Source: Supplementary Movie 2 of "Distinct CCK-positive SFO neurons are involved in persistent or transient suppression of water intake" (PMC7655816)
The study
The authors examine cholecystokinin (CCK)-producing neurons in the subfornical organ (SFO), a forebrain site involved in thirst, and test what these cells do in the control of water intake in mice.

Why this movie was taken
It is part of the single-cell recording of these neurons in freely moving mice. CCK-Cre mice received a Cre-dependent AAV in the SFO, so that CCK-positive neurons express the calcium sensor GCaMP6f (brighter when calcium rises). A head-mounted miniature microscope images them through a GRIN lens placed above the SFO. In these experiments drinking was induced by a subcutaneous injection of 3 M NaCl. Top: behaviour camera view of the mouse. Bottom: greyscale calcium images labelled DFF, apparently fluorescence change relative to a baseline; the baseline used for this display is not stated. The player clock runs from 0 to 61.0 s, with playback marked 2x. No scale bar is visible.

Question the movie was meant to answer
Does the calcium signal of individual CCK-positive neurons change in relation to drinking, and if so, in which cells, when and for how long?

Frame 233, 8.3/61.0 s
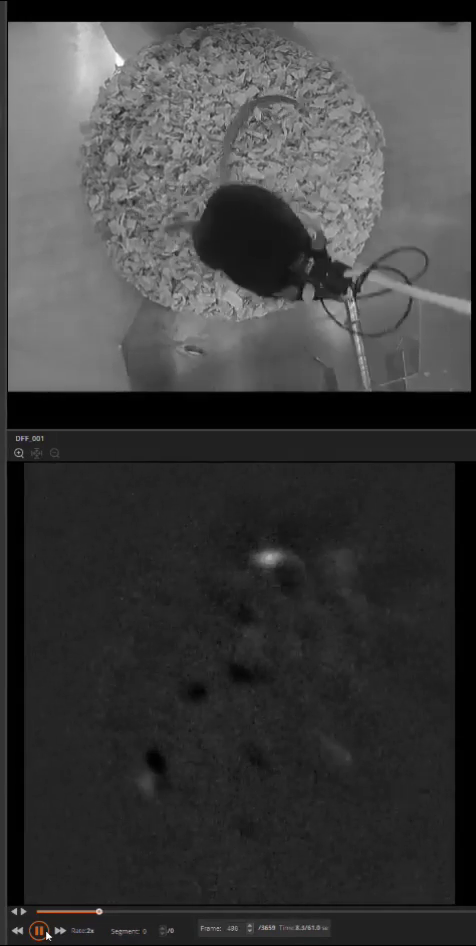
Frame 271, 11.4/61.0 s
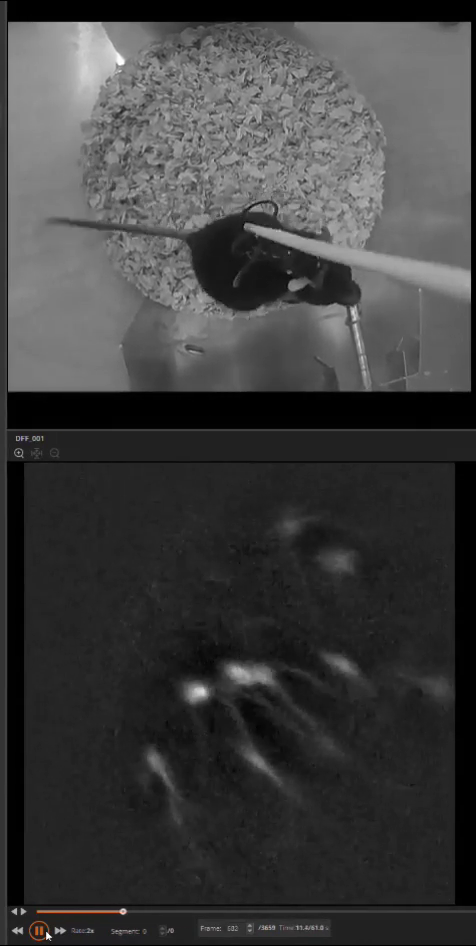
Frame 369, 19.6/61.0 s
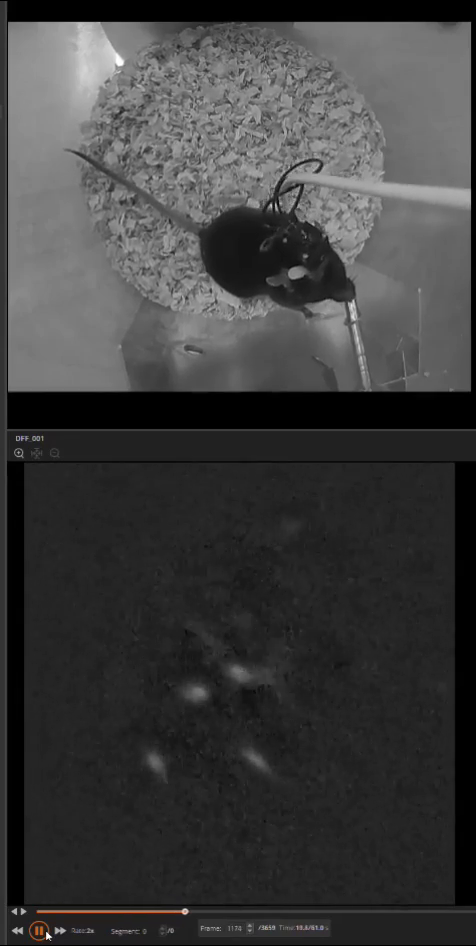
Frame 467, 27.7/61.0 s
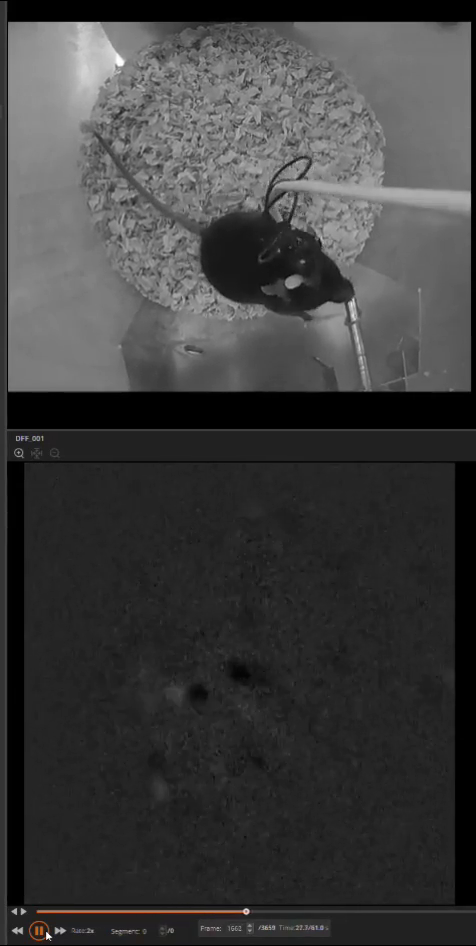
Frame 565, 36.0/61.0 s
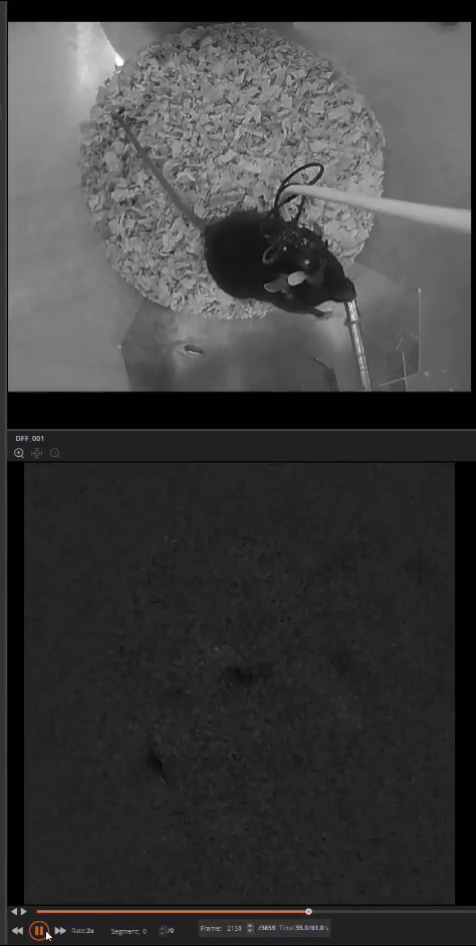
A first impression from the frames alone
Group peaks often come just before the snout leaves the tip, as if activity could trigger pauses. Seen: the group rises from 10.7 s and the snout lifts at about 11.8 s; it peaks near 15.1 s and the snout lifts at about 15.2 s; it peaks near 30 s and the snout slips aside at about 30.7 s; a weak recovery near 33.2 s precedes a slip at about 34.3 s. The notes read pauses as pacing the waves, but this order allows the reverse. Inference: if CCK neurons excite local inhibition of thirst cells, a strong burst could end a drinking run and its decay could allow return. Exceptions: the 19 s wave and the third response are not followed promptly by withdrawal, and a mouse that pauses often would give such coincidences by chance.

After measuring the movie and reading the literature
Thirst-quenching cells peak near some drinking pauses
In one minute of one thirsty mouse, brain cells that restrain drinking tended to light up after the snout returned to the water tube, but only 1 of their 6 clear group peaks was followed 0.2-1 s later by the snout coming off, no more than chance, so there is no support here for bursts that trigger pauses.

CCK-producing neurons in the subfornical organ are thought to restrain thirst by exciting local GABA cells. The first reader asked whether their bursts might end a drinking run, since group peaks seemed to come just before the snout left the tube.

The test this idea most needs here came out against it. Of 6 clear core peaks, 1 was followed by a withdrawal 0.2-1.0 s later, where 0.64 is expected by chance (p=0.49); none of seven single cells showed an excess. Mid-bout stimulation and lick-aligned data, which would test cause, cannot be had from this movie.

The listed times themselves are right. But at the two largest events peak and lift are simultaneous within one or two frames, and only the third and fourth peaks (30.07 s and a very small bump at 33.3 s) clearly lead, both before brief sideways slips. What leads in 4 of 4 is the rise, as it would for any signal that climbs while the animal drinks. If simultaneous events count, 4 of 7 peaks pair with withdrawals (1.3 expected, p=0.02), and two cells, C1 and LL, reach p=0.002 and 0.015; this weakens with a stricter withdrawal threshold or a higher peak threshold and without the first two waves. Strong responses at 19.2 and 50.8 s were followed by about 6 and 9 s at the tube. All 3 long departures began near the signal floor, and withdrawals per second of contact were no more frequent at high than at low signal (0.20 against 0.25).

The firmer relation runs from behaviour to cells. With automatic events, 8 of 10 snout returns were followed by a core rise within 0.5-2.5 s (3.9 expected, p=0.003). It is imperfect: 2 of 10 rises, or up to 5 with the strictest threshold, had no such return, and lags vary from 0.6 to 2.1 s. Responses also decay with the snout still at the tube. This fits an intake-driven, adapting signal, as the paper describes: response to water and not an empty spout, decay within about 20 s, repeated responses in this very movie. That swallowing is the trigger is inferred.

The paper already argues that these cells transiently suppress drinking, but its manipulations act over minutes on all CCK cells and the figures align only to first intake. A preprint links lick-triggered inhibition of thirst neurons to bout termination in rats. The sampled frames of the only other movie show no behaviour.

Verdict: timings partly confirmed, causal reading not supported; what is solid is in the source paper. One mouse, one minute; low interest.

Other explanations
1. Bursts trigger brief pauses through local inhibition (first reader), about 12%. For: rise leads 4 of 4 listed events; C1 and LL pair with withdrawals when simultaneous events count; stimulating all CCK cells lowers intake, silencing raises it. Against: strict-lead excess absent (1 of 6, p=0.49); 3 of 7 peaks unfollowed; withdrawal rate not higher at high signal; 3 of 3 long departures at low signal. The needed tests, mid-bout stimulation or lick-aligned data over sessions, cannot be run here.
2. Chance in a mouse that lifts or slips about every 5 s, about 13% as the sole account. For: result depends on window, distance threshold and the first two waves. Against: those two coincidences are tight.
3. Movement or timing artefact, about 5%. For: synchrony below about 0.2 s is uncheckable from a screen capture and events 1-2 depend on it. Against: paired start/stop; camera said to be synchronised to calcium recording; neighbouring cell A is silent at 11.8 s and active at 15.4 s; large head turns at 25-27 and 45-48 s give no comparable flash.

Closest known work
Nearest on the data: PMC7655816 (source, opened). Same cells, repeated transient response to water, suppression of intake when activated. Differs: no alignment to pauses.
Nearest on the idea: PMC13648541 (preprint, opened at passages). In rats, says lick-triggered inhibition of thirst-promoting MnPO-Agtr1a neurons drives lick-bout termination; stimulating these cells at each lick lengthened bouts from 10.1 to 57.1 s. Differs: other nucleus, thirst cells rather than CCK cells, bouts of tens of seconds.
PMC6014472 (review, opened): Oxtr-PBN cells respond to drinking, not an empty bottle, and reduce intake.
PMC10937250 (review, opened): restates the source circuit.
PMC9075950 (abstract only): Purkinje cells ramp before lick-bout termination.
PMC5161740 and PMC6086126 were tried and are not in the open collection.
Left as new: only an unestablished pairing, 2 tight coincidences in one mouse.

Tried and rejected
Snout threshold 48 replaced by 58 with opening; first script failed on an array size, fixed in a check. Hand-picked returns and rises (four wobbles omitted) were replaced by automatic events at three distance thresholds: the return-to-rise relation held, p=0.003-0.04. Circular-shift and interval-shuffle nulls, several windows, single cells, removal of the first two waves: peak-to-pause excess appears only if simultaneous events count, and is fragile. Panel offset in playback rejected at 0.2 s. Movie 1 as control: no behaviour view. Lick-by-lick alignment impossible at this frame rate.

